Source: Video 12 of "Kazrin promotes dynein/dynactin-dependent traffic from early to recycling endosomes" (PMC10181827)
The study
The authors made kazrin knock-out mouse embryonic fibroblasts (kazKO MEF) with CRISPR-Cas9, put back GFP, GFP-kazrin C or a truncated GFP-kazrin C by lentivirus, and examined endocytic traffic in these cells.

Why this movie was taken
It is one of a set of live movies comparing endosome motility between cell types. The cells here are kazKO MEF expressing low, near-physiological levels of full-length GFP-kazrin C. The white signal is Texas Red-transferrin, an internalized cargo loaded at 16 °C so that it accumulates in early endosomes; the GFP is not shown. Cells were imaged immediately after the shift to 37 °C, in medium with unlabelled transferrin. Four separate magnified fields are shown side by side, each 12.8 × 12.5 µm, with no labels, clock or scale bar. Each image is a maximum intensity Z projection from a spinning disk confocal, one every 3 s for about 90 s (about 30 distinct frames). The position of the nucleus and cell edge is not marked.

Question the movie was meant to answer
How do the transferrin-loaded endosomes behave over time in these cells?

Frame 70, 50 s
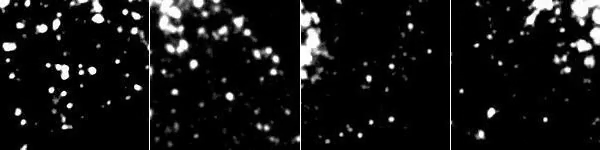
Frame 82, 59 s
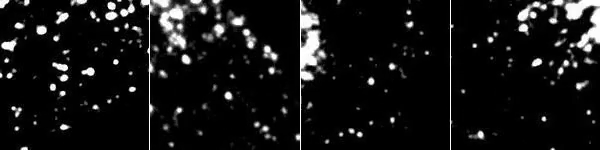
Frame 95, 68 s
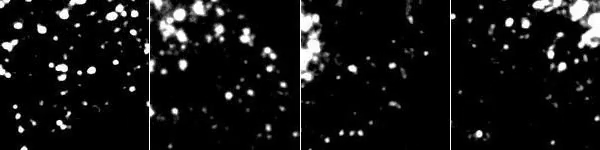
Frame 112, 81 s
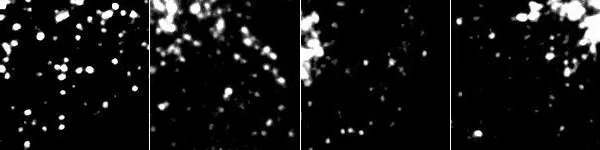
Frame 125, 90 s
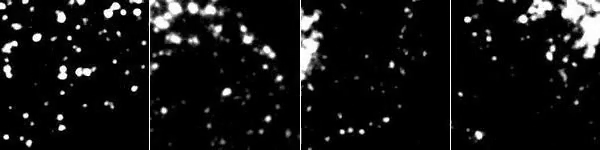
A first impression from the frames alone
A compact endosome extends a strand, is replaced within one interval by a bead chain, and a compact body then appears about 2 µm closer to the accumulation. Seen: one large round endosome stays compact from about 41 to 79 s while creeping roughly 1 µm. A faint strand points from it toward the accumulation at 72-77 s. At 79 s a beaded strand lies between it and the accumulation. At 81 s the large body is gone and a chain of about six or more small bodies covers the gap. By 84 s one large compact body sits roughly 2 µm closer to the accumulation. The notes treat the breakup (76-81 s) and the packing (81-86 s) as separate events. Read together they could be one relocation, in which the endosome is drawn out along a track as a tubule or bead chain and condenses again at the far end. Alternatives: true vesiculation followed by clustering of different carriers, or a fast run during the Z stack, which would place one endosome at several positions in a maximum projection and mimic beads. The strand seen before the breakup argues weakly against a pure stack artefact.

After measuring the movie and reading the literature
Endosome breaks into beads, then regathers nearer cluster
In one event in one cell, a round transferrin-filled endosome gave way within one 3-second interval to a short row of smaller bodies, and one image later a looser body of similar brightness lay about 2 µm closer to the endosome cluster; this may be one endosome drawn out and moved, but merging of different carriers cannot be excluded.

Transferrin enters sorting endosomes, leaves partly through tubules, and is carried inward by dynein. The question was whether one endosome in a GFP-kazrin C rescued cell moved by being pulled apart and reassembled. First, what is missing: the raw slices, bead tracking between 3 s images and any motor or microtubule readout were not available, and the sequence did not repeat: 1 of 27 abrupt vanishings in this movie and 0 of 85 in five others.

The sequence itself is there. One compact body stays within about 1.2 µm for some forty seconds. A faint strand links it toward the accumulation in two images. Two images after that it is replaced by beads, and one image later a single body sits 2.1 µm inward.

Two details weaken the first reading. In the image just before break-up the strand has disconnected, while a separate beaded arm has grown from the accumulation. And only three of six beads lie by the old site. The regathered body is also looser than the original.

Signal is compatible with one relocating body: endosome, three beads and later body give 16.4k, 17.8k, 18.5k as displayed, 27.7k, 26.7k, 27.9k with a Gaussian clip correction, and 20.1k, 26.3k, 25.6k with a flat-top model. Agreement is no better than about 30%. The speed is ordinary.

The main rival is vesiculation followed by clustering with material from the arm. Arm beads lose signal at the same step, and a matching new body appears near 15 of 97 persisting endosomes in this crowded panel. I put one-body relocation at about 50% and this rival at about 40%.

A Z-stack illusion is unlikely: a simulated endosome broke apart only near 6 µm/s, with full-width copies, and other jumping endosomes stay compact. Slice timing had to be assumed.

Near relatives exist: a wild-type body that stretches and rounds up, and a body in panel 4 that leaves trailing a strand.

The paper measures track length and speed; its text and all Fig 6 panels and supplements show no such event. Endosome elongation under opposing motors and transferrin tubule fission are established. What remains new is one undersampled regathering, with no evidence tying it to kazrin. Raw Z slices, or single-plane imaging at 5-10 Hz with an endosome marker, would decide it.

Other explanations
1. True vesiculation followed by clustering or fusion, including material from the arm: about 40%.
- For: upper beads hold about 23k at k26 but only about 12k remains in the right-hand body at k27, and about 10k leaves the fitted area. The new body is looser, and matching new bodies appear near 15 of 97 persisting endosomes.
- Against: the lower three beads vanish together and their summed signal matches the new body (26.7k to 27.9k; 26.3k to 25.6k).

2. Fast run during the Z stack: about 5%. The decisive test, the raw slices, cannot be run; slice number and slice time are unpublished.
- For: a projection of 0.46 µm steps can duplicate a moving object, and the flat-top signal rise (1.31-fold) is in the direction expected.
- Against: in simulation (16 slices, 0.05-0.187 s, both assumed) separate bodies appeared only at 6 µm/s with 0.1 s slices; total signal rose 1.64-fold and copies kept full width. The observed displayed rise is 1.09-fold and bead at (31,58) is about half the endosome's width. Other endosomes jumping about 1.5 µm per interval stay compact (panel 4, a check, step by eye).

3. Focus loss with unrelated bodies arriving: about 5%. Panel total and registration are steady.

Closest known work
Nearest opened: PMC4071412 (review): early endosomes in Dictyostelium and HeLa cells pause and elongate as if under opposing forces before reversing (citing Soppina 2009, not opened); SNX5/6-dynactin drives tubule elongation or scission. Same: elongation linked to motor transport. Left as new: the bead row and regathering about 2 µm on, seen once.
Also opened: PMC3091875, live transferrin tubules pinch off HeLa endosomes at 2 s frames, and perinuclear movement of the EGF-holding remainder requires fission; no regathering in the passages read. PMC9845747, review of motor-driven tubulation and tug-of-war.
Abstract only: PMC2714578 (SNX5/6 and p150glued); PMC4021352 (motors give longitudinal tension supporting fission); PMC5482975 (vesicles circumvent obstacles).
Eight open-access searches found no match for the whole sequence.

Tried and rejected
- Vanishing search: V12 27/329, WT 15/116, KO 2/175, GFP 7/326, Nt 9/406; V11 kazrin C 28/787, GFP 3/230, Nt 21/641. It finds the target, but by eye nearly all others are jumps, merges or elongations. Not a new result: it roughly follows the paper's motility finding, and videos 9 and 10 have half the resolution.
- Stricter automatic test (at least 2 new fragments, then a matching body): failed its positive control. It missed the target, whose beads merge at threshold, so its hits and blanks are not counted as evidence.
- Chance test: a matching new body within 0.85-3.1 µm of persisting endosomes in 23 of 254 overall and 15 of 97 in this panel. Against specificity.
- Elongated-object count: present in every movie measured, not specific.
- Box sums: confounded by neighbouring bodies and clipping; the lower box fell from 27k to 23k to 4k as signal moved out.
- Panel 4 tracker locked onto the residual body.

